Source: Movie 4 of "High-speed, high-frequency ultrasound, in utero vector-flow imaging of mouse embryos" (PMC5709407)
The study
The authors adapt high-speed plane-wave ultrasound (18-MHz linear array) and multi-angle vector-flow processing to map blood flow direction and speed in living mouse embryos inside the anaesthetised mother.

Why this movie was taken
It applies vector-flow analysis to an image plane containing the heart and umbilical vessels of an E16.5 embryo (Swiss Webster, no treatment beyond maternal anaesthesia). Top: greyscale B-mode image with arrows pointing in the estimated flow direction; arrow length and colour scale with speed (0 to 8 cm/s, green to red). Bottom: Doppler spectrogram (Hz) from a region of the umbilical cord; the yellow line marks the time of the displayed image. Structures are not labelled in the frames shown. Acquisition was 20 kHz with five transmit angles (4 kHz effective); the full sequence is 245 ms, just under one cardiac cycle. The movie appears to cover only part of it; the interval between movie frames is not stated. Scale bars 2 mm and 50 ms. The probe was hand-held.

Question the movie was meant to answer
What are the direction, speed and timing of blood flow in the embryonic heart and umbilical vessels during the cardiac cycle?

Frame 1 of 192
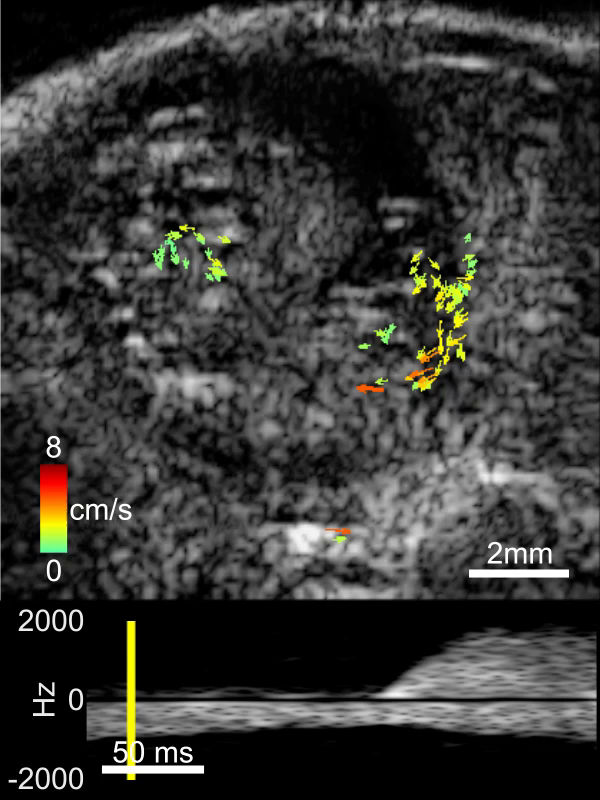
At E16.5 the embryo's heart drives two circuits at once, its own tissues and the placenta. The mouse cord's single umbilical artery [PMC4227466] carries pulses of oxygen-poor blood to the placenta, and the umbilical vein returns oxygenated blood through the liver and ductus venosus to the right atrium. The foramen ovale and ductus arteriosus then let most of it bypass the lungs. Moving red cells scatter the ultrasound, so the arrows can show how heart filling and ejection relate in time to cord flow.

The cord is now in arterial diastole. At the time line its spectrogram has almost no signal on the arterial side, while the opposite, probably venous, band is steady; the arterial upstroke comes roughly 120 ms later. In other work, end-diastolic flow was detectable in only 38% of mouse umbilical arteries at E15.5 but 94% at E18.5, as placental resistance falls [PMC4227466], so a near-absent signal is plausible here. Placental return therefore continues between pulses. The curved stream away from the probe and then toward the embryo's interior, mostly 2–3 cm/s and up to about 5, is probably that vein, since its direction fits the negative Doppler shift. A few slow vectors along its outer, superficial side head toward the probe, perhaps weak arterial flow or a loop of the vein.

Slower blood in the separate cluster, probably the heart, fans out and deeper, perhaps as a chamber fills, though chamber identity and cardiac phase are not yet established. The few isolated deep vectors cannot be assigned to a vessel.

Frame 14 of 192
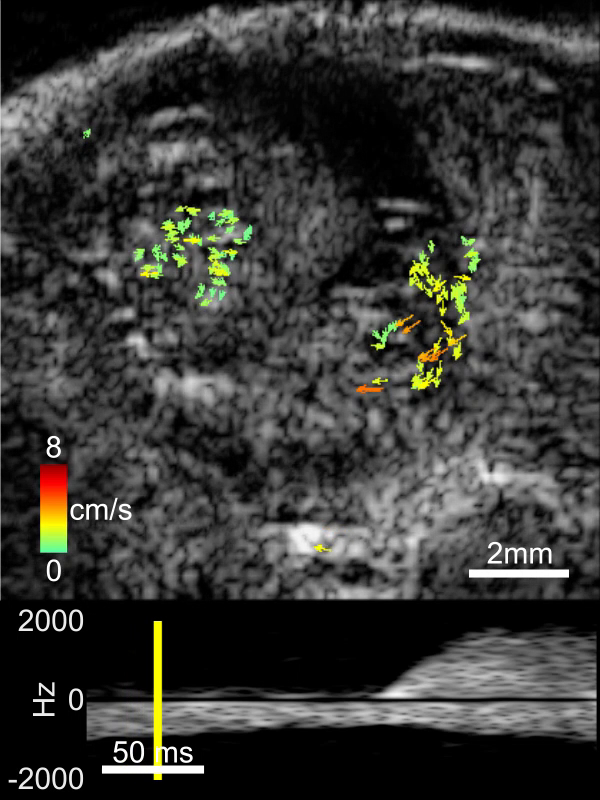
The heart's blood is becoming more widely mobile while the umbilical artery remains in diastole. Over about 13 ms on the spectrogram, detectable flow in the probable heart grows from a small arc into a broader patch. Most of this change comes in the second half of the interval. Speeds stay low, mostly about 1–3 cm/s, and directions are mixed, which argues against a single ejection jet. The arterial upstroke is still about 110 ms away, so this is probably diastolic filling, with incoming blood spreading and turning inside one or more chambers. Wall motion, or slow blood just crossing the detection threshold, could also contribute.

The probable umbilical vein barely changes, still carrying blood inward at mostly 2–3 cm/s, so placental return does not depend on an arterial pulse at that instant. A short, faster inward segment appears beside the main stream late in the interval, perhaps another stretch of the same vein or a weak estimate. The isolated deep vectors vanish and return reversed, so they are probably unreliable estimates.

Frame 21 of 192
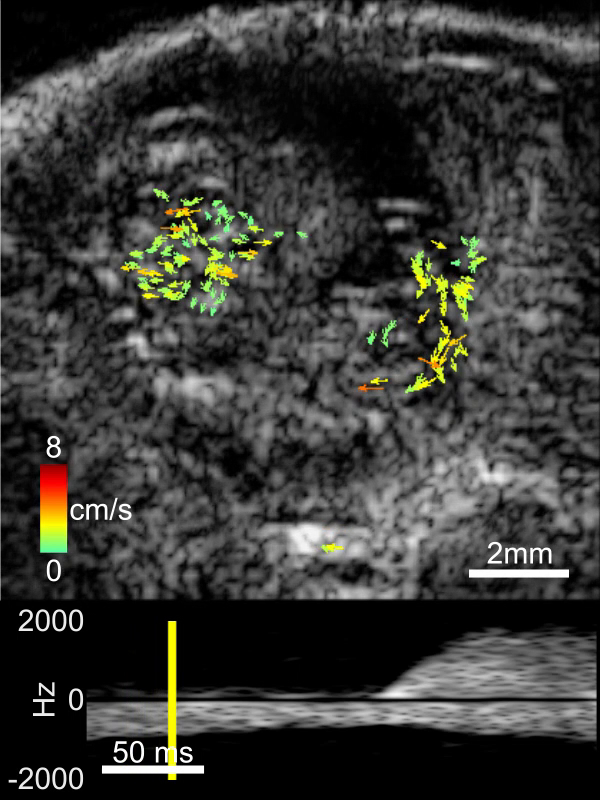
Blood in the probable heart keeps gaining speed and spreading, which fits filling gathering pace before ejection. In about 7 ms, moving blood widens from roughly 2.3 to 3 mm across. The first 4–5 cm/s streams appear near opposite sides and persist, heading outward both ways while slower blood turns between them. With no arterial pulse in the cord for about another 100 ms, this looks more like inflow spreading through one or more chambers than ejection into an outflow vessel. In other work on fetal mice, the atrial-contraction wave dominates ventricular inflow at every stage measured [PMC3951091], but these frames cannot separate that from passive filling. The fastest vectors run mostly across the beam, where speed estimates are less certain, and wall motion may contribute.

The probable umbilical vein keeps carrying blood inward at mostly 1–3 cm/s. The faster segment beside it drops out within a few milliseconds, so it may be a vessel only partly in plane or a weak estimate.

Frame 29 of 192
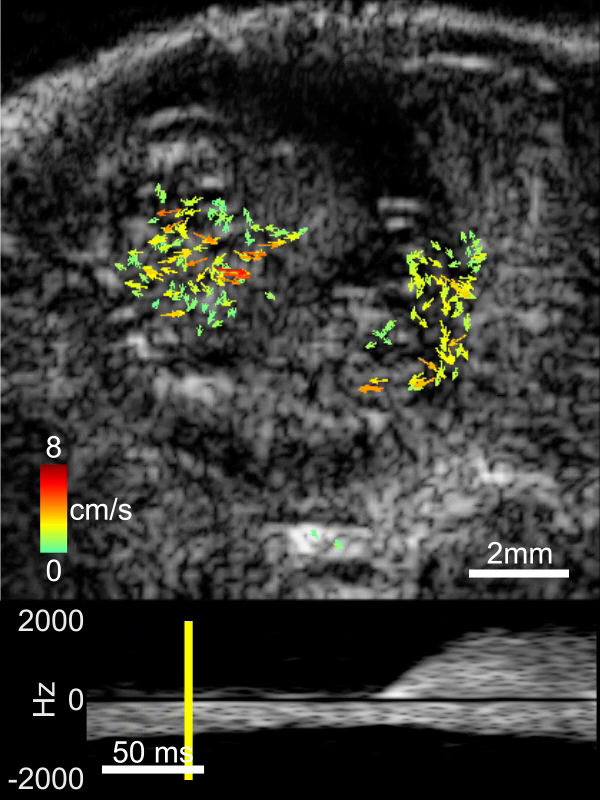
Filling of the probable heart is now becoming more directed. Over about 8 ms, blood on the side nearer the cord speeds up from about 4 to 6 cm/s, and its strongest stream runs toward that side steadily from the middle of the interval on. A second stream above it lengthens and joins what had been isolated vectors, so blood now moves along a continuous path at the heart's margin. Slower, turning blood still surrounds both, as expected where inflow enters a chamber.

The umbilical arterial upstroke is still about 95 ms off, probably too long for a pulse to travel from heart to cord, so I favour inflow, perhaps driven by atrial contraction, over ejection. Without visible valves, an outflow stream cannot be excluded.

The probable umbilical vein still carries blood inward at about 2–4 cm/s, and its spectrogram band stays nearly constant. The heart's local acceleration therefore has no obvious counterpart in placental return yet.

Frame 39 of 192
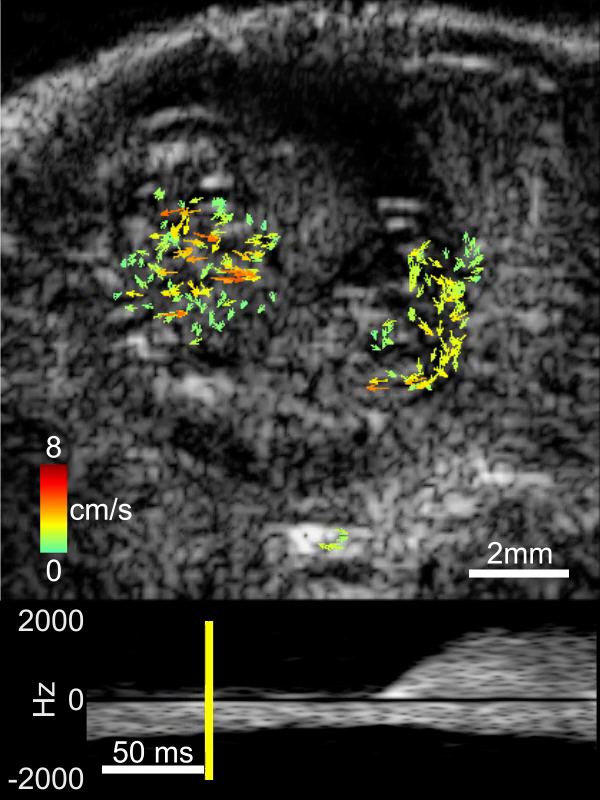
The rush of blood through the probable heart has passed its local peak but not ended. Over about 10 ms, the main stream toward the cord side eases from roughly 6 to 5 cm/s, and the longer path above it breaks up and retracts from about midway. Slower blood still turns around the remaining streams. With the umbilical artery about 85 ms from its upstroke, this fits a filling wave losing its driving pressure gradient, perhaps after an atrial push. Blood shifting out of plane could look similar.

The probable umbilical vein still carries blood inward, with fewer fast vectors. Its spectrogram band narrows slightly, from about 870 to 800 Hz, perhaps as placental pressure runs down in diastole.

The deep vectors I dismissed as unreliable now persist, multiply and strengthen to about 2 cm/s. They sit on a bright reflector, so they may be tissue motion rather than blood.

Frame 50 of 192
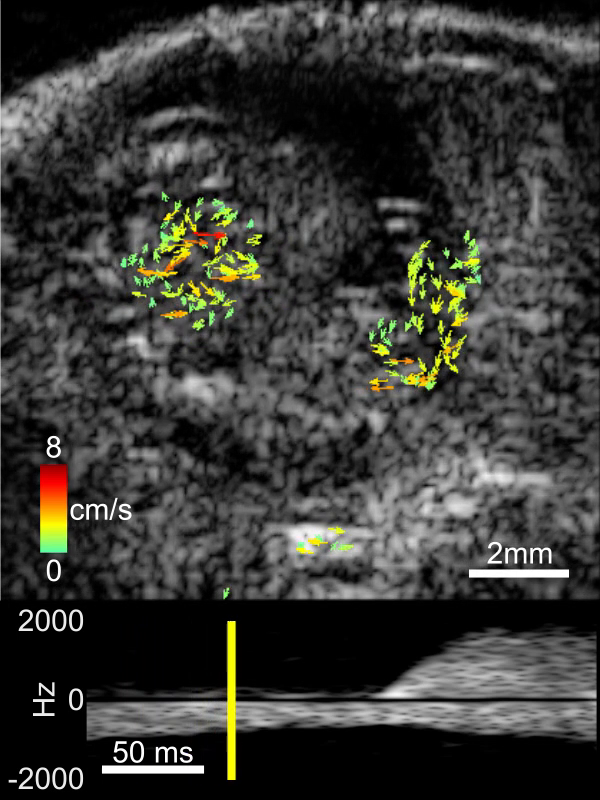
Filling in the probable heart is redistributing while its total extent shrinks. Over about 11 ms the main stream toward the cord side slows to about 4–5 cm/s, while a shorter stream above it, heading the same way, builds steadily to about 6–7 cm/s. The area of fast-moving blood still falls by about a sixth, so the upper stream is a local acceleration within a waning rush.

Detectable motion shrinks from roughly 3.3 to 2.8 mm across, mostly losing slow blood at the margins. Blood slowing near the walls while inflow narrows through an opening would explain this, perhaps late in atrial contraction. The cord's arterial upstroke is still about 75 ms away, which argues against ejection, though valve and chamber identity remain unresolved.

The probable umbilical vein still carries blood inward at about 1–3 cm/s. Beside its inner end a persistent opposite-facing segment appears, perhaps a bend, another vessel or an uncertain across-beam estimate. The deep vectors now oppose one another, further weakening a vessel interpretation.

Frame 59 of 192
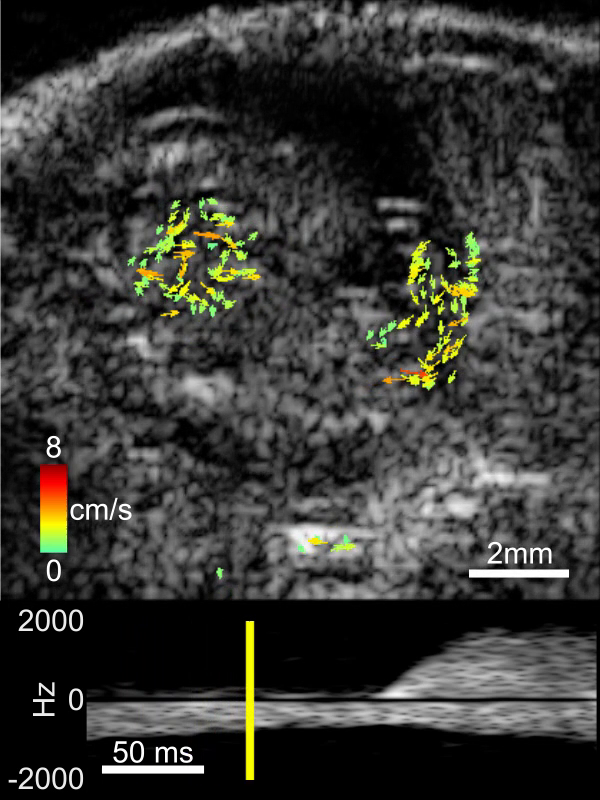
The filling wave in the probable heart is now losing speed overall. Over about 9 ms, the stream that had reached 6–7 cm/s falls to about 5 cm/s, mostly in the first half of the interval, and the cord-side stream eases to about 3–4 cm/s. Detectable motion shrinks a little further, to about 2.6 mm across, with slow blood dropping out mainly at the deep margin. With the arterial upstroke still about 65 ms away, this fits pressures evening out between an inflow chamber and the one it fills, perhaps as an atrial push ends. Blood leaving the plane could look the same. A short central stream persists at about 4–5 cm/s and now runs more along the beam, so blood is still moving inside the chamber.

The probable umbilical vein continues inward at about 2–4 cm/s, with little change in its spectrogram band. The opposite-facing segment at its inner end does not vanish but moves roughly half a millimetre closer to the vein and reaches 5–6 cm/s. It may be a neighbouring vessel carrying blood out of the embryo, though it lies across the beam, where direction is least certain.

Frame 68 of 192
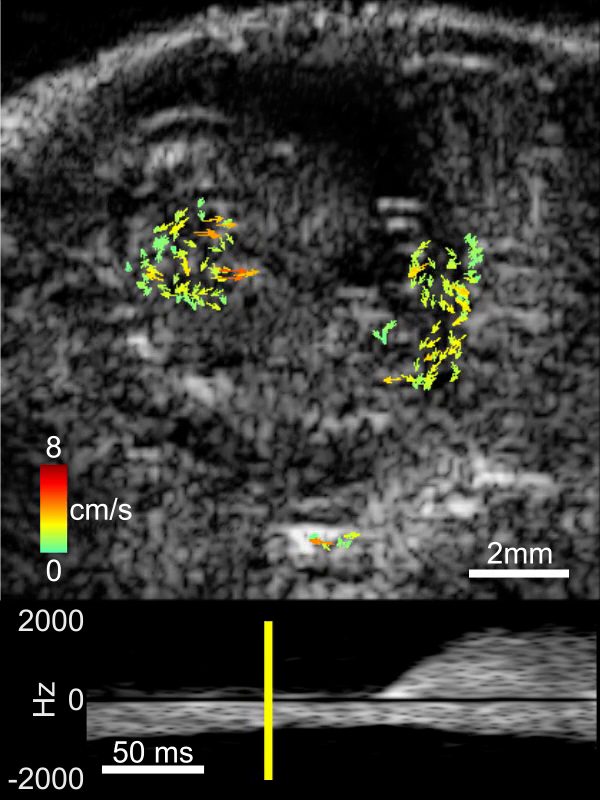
Blood in the probable heart is concentrating into two streams toward the cord side while the rest slows. Over about 9 ms the lower stream re-accelerates from about 3–4 to 5–6 cm/s, mostly in the second half, against a background of continuing overall decline. The upper stream holds near 5 cm/s, but the central along-beam stream falls to about 3 cm/s and slow blood between and around the streams drops out. A late filling pulse could do this. So could early ventricular contraction, which becomes harder to exclude with the umbilical arterial upstroke now only about 55 ms away. No valve or outflow vessel is identifiable to decide.

The probable umbilical vein still flows inward at about 2–4 cm/s, with fewer moving-blood signals along its side branch and a quick slowing at its inner end, perhaps as placental driving pressure declines.

One deep vector reaches about 5 cm/s amid disagreeing neighbours, probably too fast for tissue motion, so estimation error now seems likelier.

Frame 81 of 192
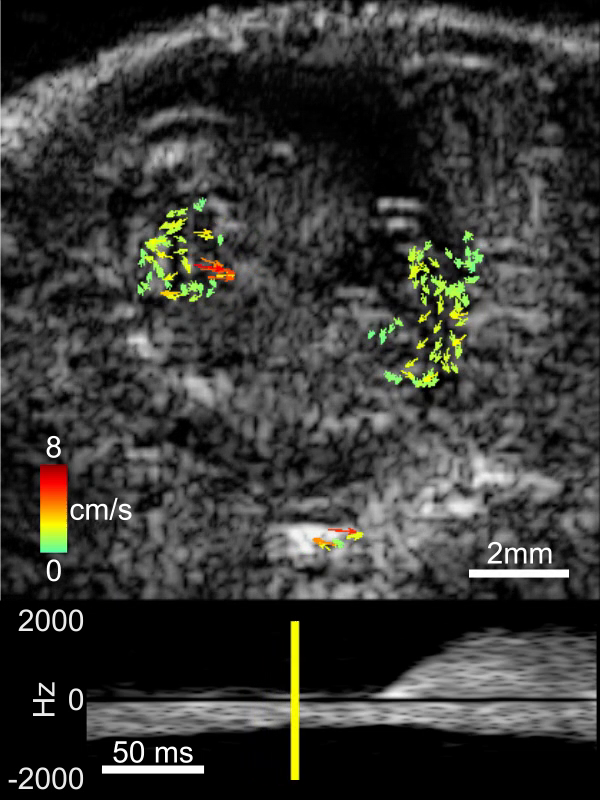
Blood in the probable heart is now concentrating into one dominant stream while the surrounding flow dies down. Over about 13 ms the lower cord-side stream quickens from 5–6 to about 6–7 cm/s, mostly in a step near mid-interval, and then holds. Its fast core also sits about 0.4 mm farther into the chamber. The upper stream falls to about 3–4 cm/s, and detectable motion narrows from about 2.6 to 1.9 mm, leaving slower blood around the jet. This fits a late atrial push through a narrow inlet, but early ejection fits too: the umbilical arterial upstroke is only about 40 ms away, perhaps within pulse-travel time.

The probable umbilical vein still flows inward, but slows to about 1–3 cm/s, most clearly at its inner end, while its spectrogram band narrows slightly. Placental driving pressure is probably running down in late diastole.

A deep vector of about 6–7 cm/s appears abruptly against its neighbours, again suggesting estimation error.

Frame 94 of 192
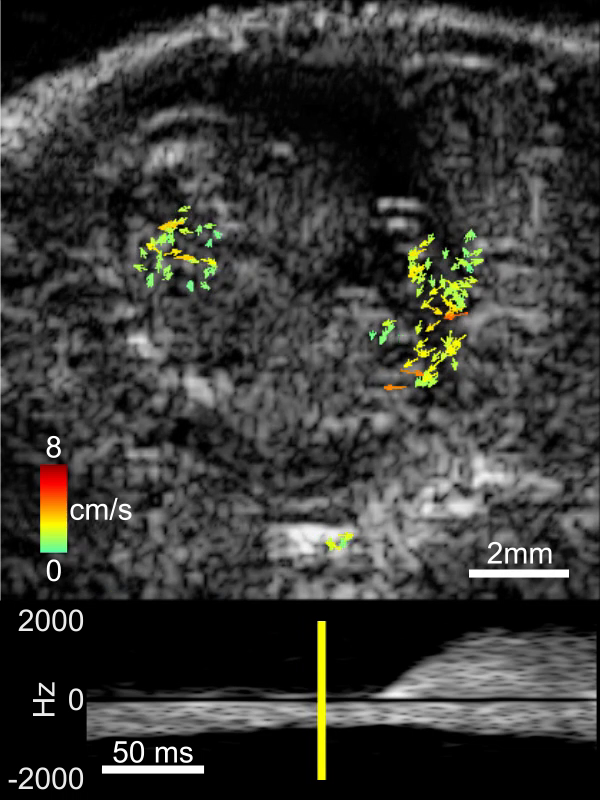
The filling stream in the probable heart is dying away. Over about 13 ms the dominant jet falls from 6–7 to about 4 cm/s, mostly in the first two-thirds of the interval, and moving blood contracts from about 1.9 to 1.6 mm across. The umbilical arterial upstroke is now only about 30 ms away, so early ejection should be building rather than fading. The decline therefore favours a late atrial push ending as chamber pressures even out, perhaps just before ventricular contraction. An outflow stream outside the image plane could still be missed. An opposite-facing stream reaches about 4–5 cm/s only at the end, so it is not yet a firm event.

The probable umbilical vein recovers to about 2–4 cm/s, so the slowing I described was not a sustained decline. A mid-vessel inward segment holds near 5 cm/s, but the spectrogram band does not widen. Opposing fast vectors at the inner end suggest uncertain across-beam estimates rather than a surge in placental return.

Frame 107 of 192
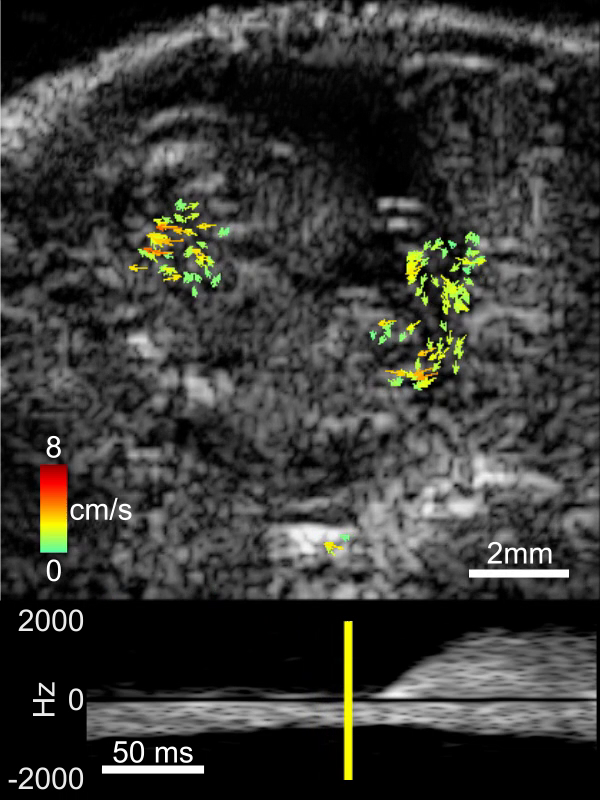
Blood in the probable heart reverses its main direction, which probably marks the start of ventricular contraction. Over about 13 ms, the filling stream toward the cord side lingers at first, then largely disappears around mid-interval. Blood moving away from the cord side spreads from one short stream into several neighbouring ones at about 4–6 cm/s and stays that way. The opposite-facing stream I called not yet firm was therefore a real event. The umbilical arterial upstroke is now only about 16 ms away, a plausible delay for a pressure pulse to reach the cord, so early ejection fits best. Brief backflow as an inlet valve closes, or a vortex left by filling, remains possible because no valve or outflow vessel is visible.

The probable umbilical vein still flows inward, mostly at about 1–4 cm/s, but a gap opens midway along it. The 5 cm/s segment there vanishes early, so it was probably unreliable. The venous spectrogram band is near its narrowest, consistent with placental return reaching a late-diastolic low without stopping.

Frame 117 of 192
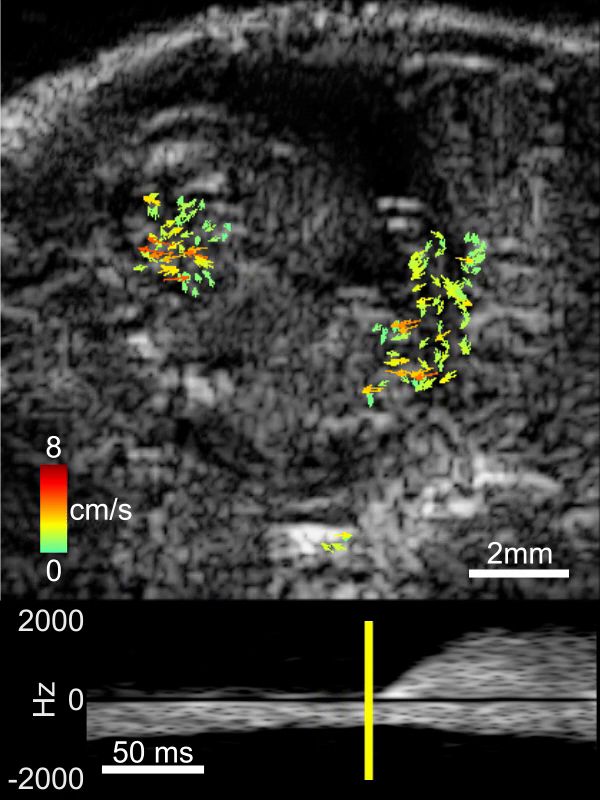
The probable heart is gaining mechanical activity as the pulse nears the cord, which fits early ventricular ejection. Over about 10 ms, the fastest blood, mostly about 4–6 cm/s, spreads from the side away from the cord into the centre and deeper part of the chamber. A separate small stream of about 4 cm/s appears near the upper margin and persists. The directions are mixed and no single outflow jet forms, so neighbouring chambers, swirling blood or wall motion may contribute. The spectrogram's arterial upstroke is now only about 6 ms away, consistent with a pressure wave already travelling down the aorta.

The probable umbilical vein still flows inward, and the mid-vessel gap refills, so it was probably signal dropout. Vectors between the vein and the embryo strengthen to about 5 cm/s only at the end, and flow reappears at the inner end from mid-interval. The cord's venous band stays narrow, so a placental surge is not supported. Colour Doppler of the same plane shows probe-directed flow first appearing along the vein's inner side at this time, so these are probably the first signs of the umbilical artery's pulse rather than venous return.

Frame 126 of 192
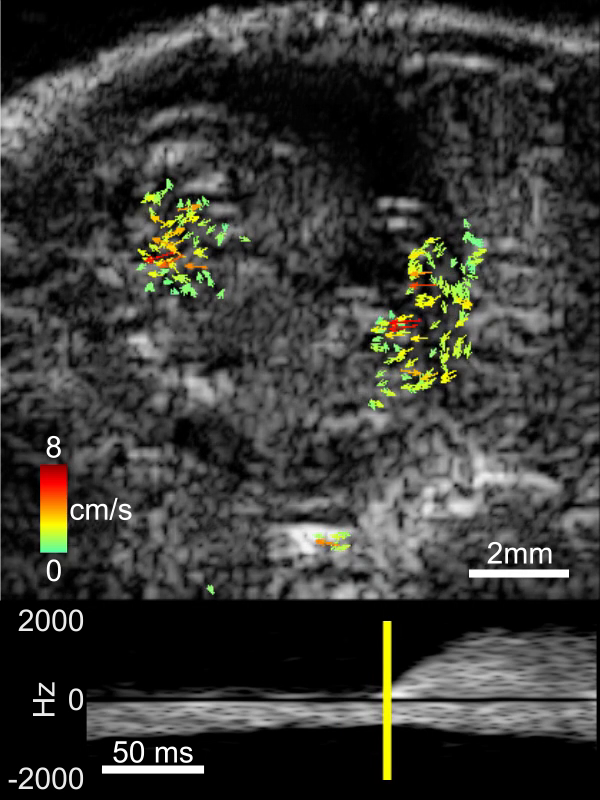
The heart's pulse is just reaching the umbilical cord, which strengthens the case that the ventricles are ejecting. About 9 ms on, the time line sits at the foot of the arterial upstroke. Blood in the probable heart has gained speed, mostly in the second half: its strongest stream, away from the cord side, rises from about 5 to 6–7 cm/s, and moving blood widens from roughly 1.9 to 2.2 mm. Directions remain mixed, so ventricular emptying, swirl and neighbouring chambers or outflow are probably superimposed.

The umbilical artery probably becomes visible as segments between the vein and the embryo, which build to about 6–7 cm/s, with a second fast one joining higher up. Their arrows point inward, across the beam, as venous flow would. But colour Doppler of the same plane shows a probe-directed strip filling along the vein's inner edge over exactly these milliseconds, as expected of arterial blood leaving the embryo. The arrows' sideways component is therefore probably misleading. The vein itself keeps flowing inward at about 1–4 cm/s and its spectrogram band barely changes, so the pulse has not visibly altered placental return.

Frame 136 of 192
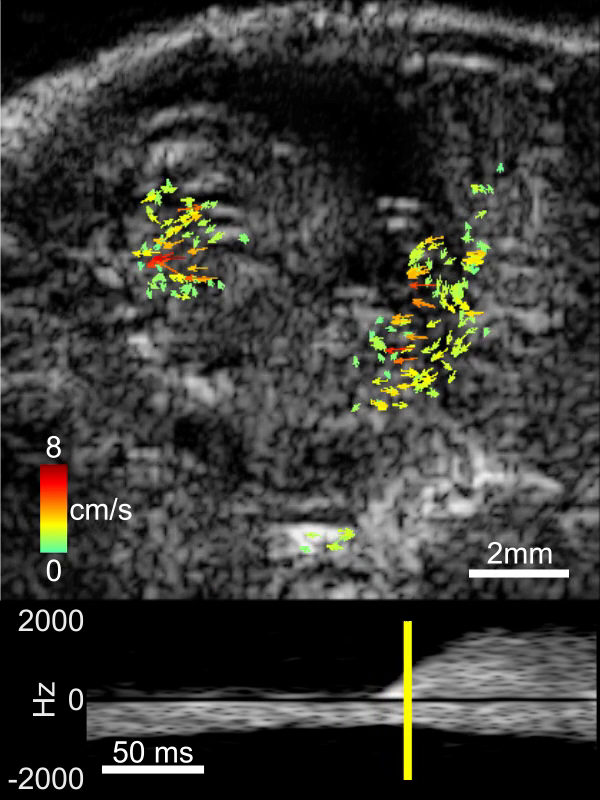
The ventricular pulse is now accelerating blood through the umbilical artery. Over about 10 ms the arterial Doppler shift climbs from its foot to roughly a third to a half of its eventual peak. Blood in the probable heart fits continuing ejection: the stream away from the cord side holds at about 6–7 cm/s, and slower blood at 4–5 cm/s increasingly lines up with it from mid-interval. The opposing upper stream remains, so chambers or swirl probably still overlap in this plane.

Several segments at 4–6 cm/s now lie between the vein and the embryo, the fastest site shifting deeper. They are probably arterial: colour Doppler of this plane shows probe-directed flow strengthening in a strip along the vein's inner side, while the venous spectrogram band barely widens. Their inward-pointing arrows run across the beam and are not a safe guide to direction.

The slow, probe-directed vectors at the cord's superficial end, present at low level since diastole, extend about 1 mm farther. Their lengthening with the pulse suggests arterial blood reaching that stretch, although the vectors are sparse.

